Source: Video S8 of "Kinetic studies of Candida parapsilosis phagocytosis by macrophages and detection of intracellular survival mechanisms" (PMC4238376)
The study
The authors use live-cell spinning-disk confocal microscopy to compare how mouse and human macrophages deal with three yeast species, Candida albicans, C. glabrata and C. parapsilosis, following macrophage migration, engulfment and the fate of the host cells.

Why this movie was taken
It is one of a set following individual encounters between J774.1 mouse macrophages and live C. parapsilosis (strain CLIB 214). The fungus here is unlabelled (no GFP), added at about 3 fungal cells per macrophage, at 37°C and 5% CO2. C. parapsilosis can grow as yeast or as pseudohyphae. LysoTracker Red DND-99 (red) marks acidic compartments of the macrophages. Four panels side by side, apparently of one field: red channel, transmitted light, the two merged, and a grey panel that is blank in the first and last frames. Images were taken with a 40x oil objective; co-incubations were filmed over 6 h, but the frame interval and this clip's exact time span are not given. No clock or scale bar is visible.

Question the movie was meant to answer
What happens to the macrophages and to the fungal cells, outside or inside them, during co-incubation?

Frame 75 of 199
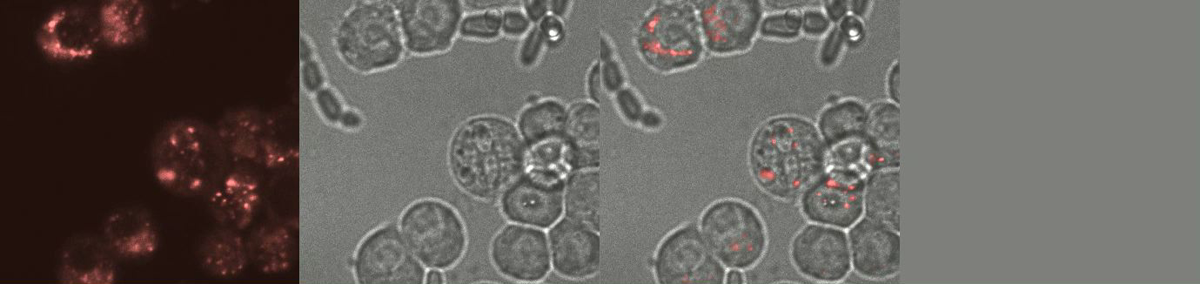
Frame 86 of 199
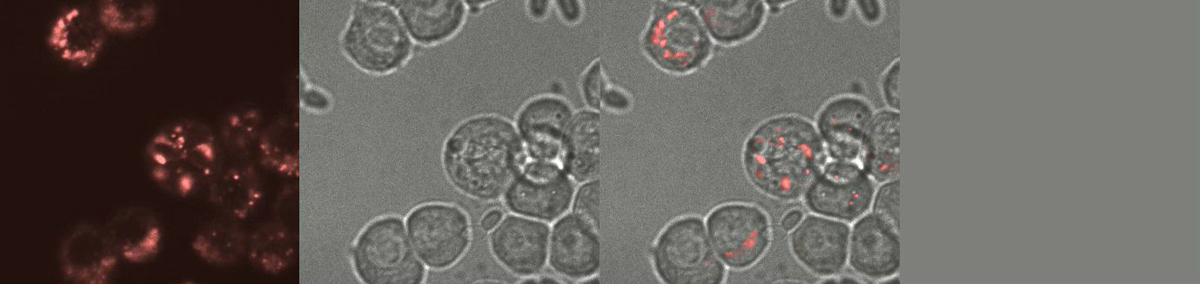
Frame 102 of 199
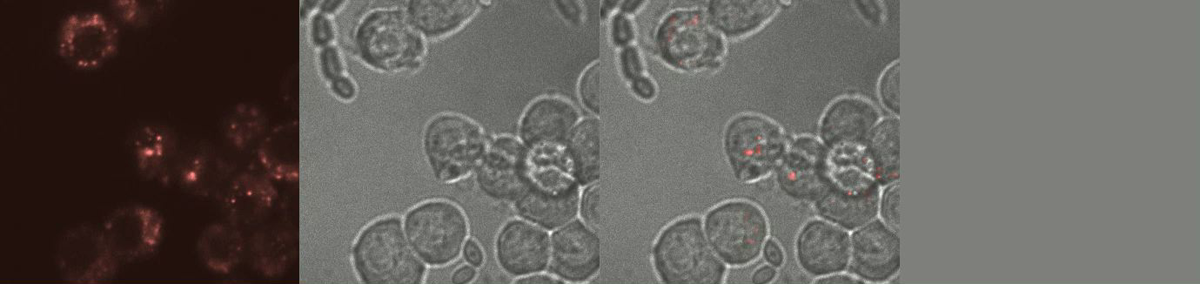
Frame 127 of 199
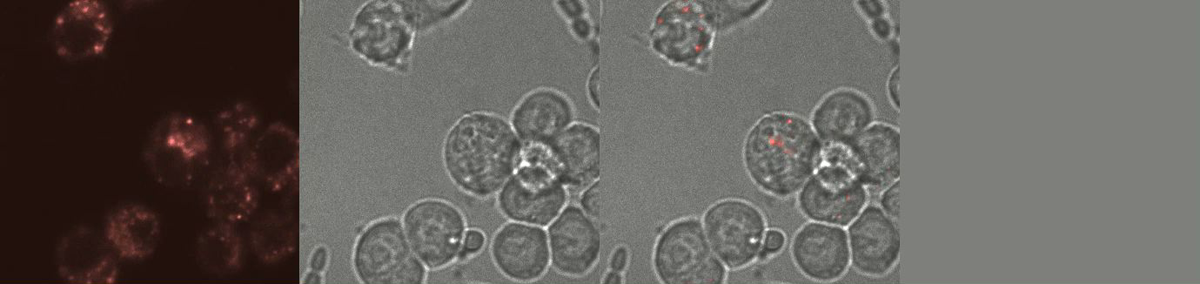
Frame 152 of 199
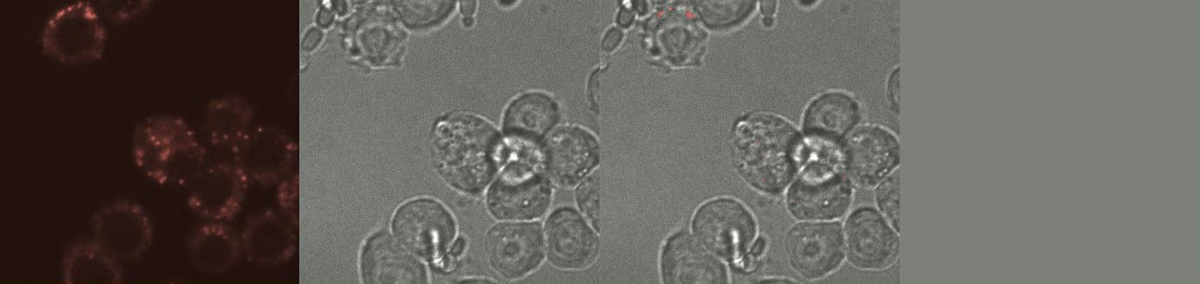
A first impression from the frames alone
Fungus-loaded macrophage cleaves into two unequal lobes, then becomes one cell again. Seen: joined elongated outlines stretch across the cell at 95–97. A furrow forms by 98–99 and two unequal lobes are clear at 102–108. One rounded outline is back by 110–114. Fungal-width outlines cross the waist at 106–108, and acidic bodies from both lobes later gather into one cluster. Known: failed division with hyphae spanning both daughters is reported for C. albicans in J774.1 cells (PMC3430961). Inference: a short-celled pseudohyphal chain of C. parapsilosis may block abscission in the same way, so true hyphae may not be needed. That the chain caused the failure is not shown.

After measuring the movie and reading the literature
Fungus-filled macrophage starts dividing, then merges back
One mouse macrophage that had swallowed Candida parapsilosis pinched into two lobes, failed to separate and became one cell again; the authors themselves name this event in the caption of this very movie.

What cannot be tested comes first. There is no DNA or midbody label, only one plane, and no dividing macrophage without fungus to compare, so mitosis is inferred and the cause of failure is untested.

The event itself is there, in one cell. A large J774.1 macrophage loaded with Candida parapsilosis is round until frame 97. A furrow appears at 98, two lobes are sharply notched from 99, the notch relaxes at 109-110, and by 111-112 there is one smooth outline. Acidic bodies form one group per lobe, then a continuous row across the former waist, then one cluster. The cell stays single until it ruptures near 191 and releases a fungal chain. The waist falls from a median 0.86 of the maximum thickness to 0.76 and returns to 0.89, while the free edge moves out and recoils. That measurement is only supporting: at stricter thresholds recovery is incomplete, and a non-dividing cell also gives low values. Notch depth misreads a neighbour junction at 60-76. Unequal lobe size is not established, because one lobe is partly covered.

The best explanation is a host division that began, failed at abscission and reversed. Overlapping daughters or squeezing fit less well. Video S7 repeats it with green fungus: furrow near 196-198, two lobes, rejoining by about 296-300 with the fungus between them. That is 2 cells in 2 of 6 movies; sampled frames of S3-S6 show none, and nor do the other cells in sampled frames of S8.

None of this is new. The caption for this movie lists aborted mitosis, pseudohypha formation and rupture. The Results say daughters fuse back together 'even though this species is able to form only pseudohyphae instead of true hyphae', which is the reader's inference. Figure 9F shows it; Figure 8 plots rupture only. The nearest outside paper measured it for C. albicans in the same line: 35.9% of divisions failed against 0.9% without fungus, with hyphae spanning both daughters in every failure, and rare cases with yeast clumps. Fusion after division also occurs with round Cryptococcus yeasts.

What remains is the cause. In S8 the chain is not resolved across the furrow, and two selected cells give no rate. Load, crowding or chance could explain the failure. The finding is real, already reported, and scores low.

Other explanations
1. Two separated daughters that overlap after 110. For: single plane, crowded cluster. Against: smooth single outline, acidic bodies across the old boundary, one cell at rupture. About 4%.
2. Non-mitotic deformation, such as squeezing by neighbours or the bright cell. For: no DNA label. Against: two-sided furrow with elongation, matches S7. About 4%.
Rivals to the cause only, not the event:
3. Failure unrelated to cargo (spontaneous or imaging/dye stress). For: no cargo-free division to compare. Against: 0.9% background failure in J774.1 in another study. About 20%.
4. Bulk load, crowding or active signalling rather than a spanning chain. For: yeast clumps rarely do it with C. albicans; post-division fusion with round Cryptococcus. About 20%.

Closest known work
PMC4238376 (source, opened): same event, same movie, same pseudohypha argument. Nothing is left as new about the event.
PMC3430961 (opened), nearest outside paper: J774.1 with C. albicans, 35.9% of 147 divisions failed and re-fused, hyphae spanning both daughters in all failures, mean 44.6 min; rare with yeast clumps, always successful with efg1 mutant. Differs in species and in true hyphae.
PMC2535564 (opened): J774.16 with Cryptococcus sometimes fuse after division; round cargo.
PMC4602145 (opened by keyword): no mention of mitosis, daughter or abort.
PMC5127043 (abstract only): nanoparticles and binucleated macrophages.
Schafer et al. 2014, cited by the source for C. albicans, not opened.
Left as new: only an untested causal question.

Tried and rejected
Notch depth: rejected, reads high at 60-76 because of a neighbour junction. Waist ratio: kept as support only, since it is threshold-dependent after 110 and a non-dividing cell also gives low values. Lobe volume ratio: not measured, right lobe occluded. Duration in minutes: not given, no clock in S8. Fungal signal: not measurable, fungus unlabelled. Control division without cargo: searched for in sampled frames of S3-S6 and S8, none found.

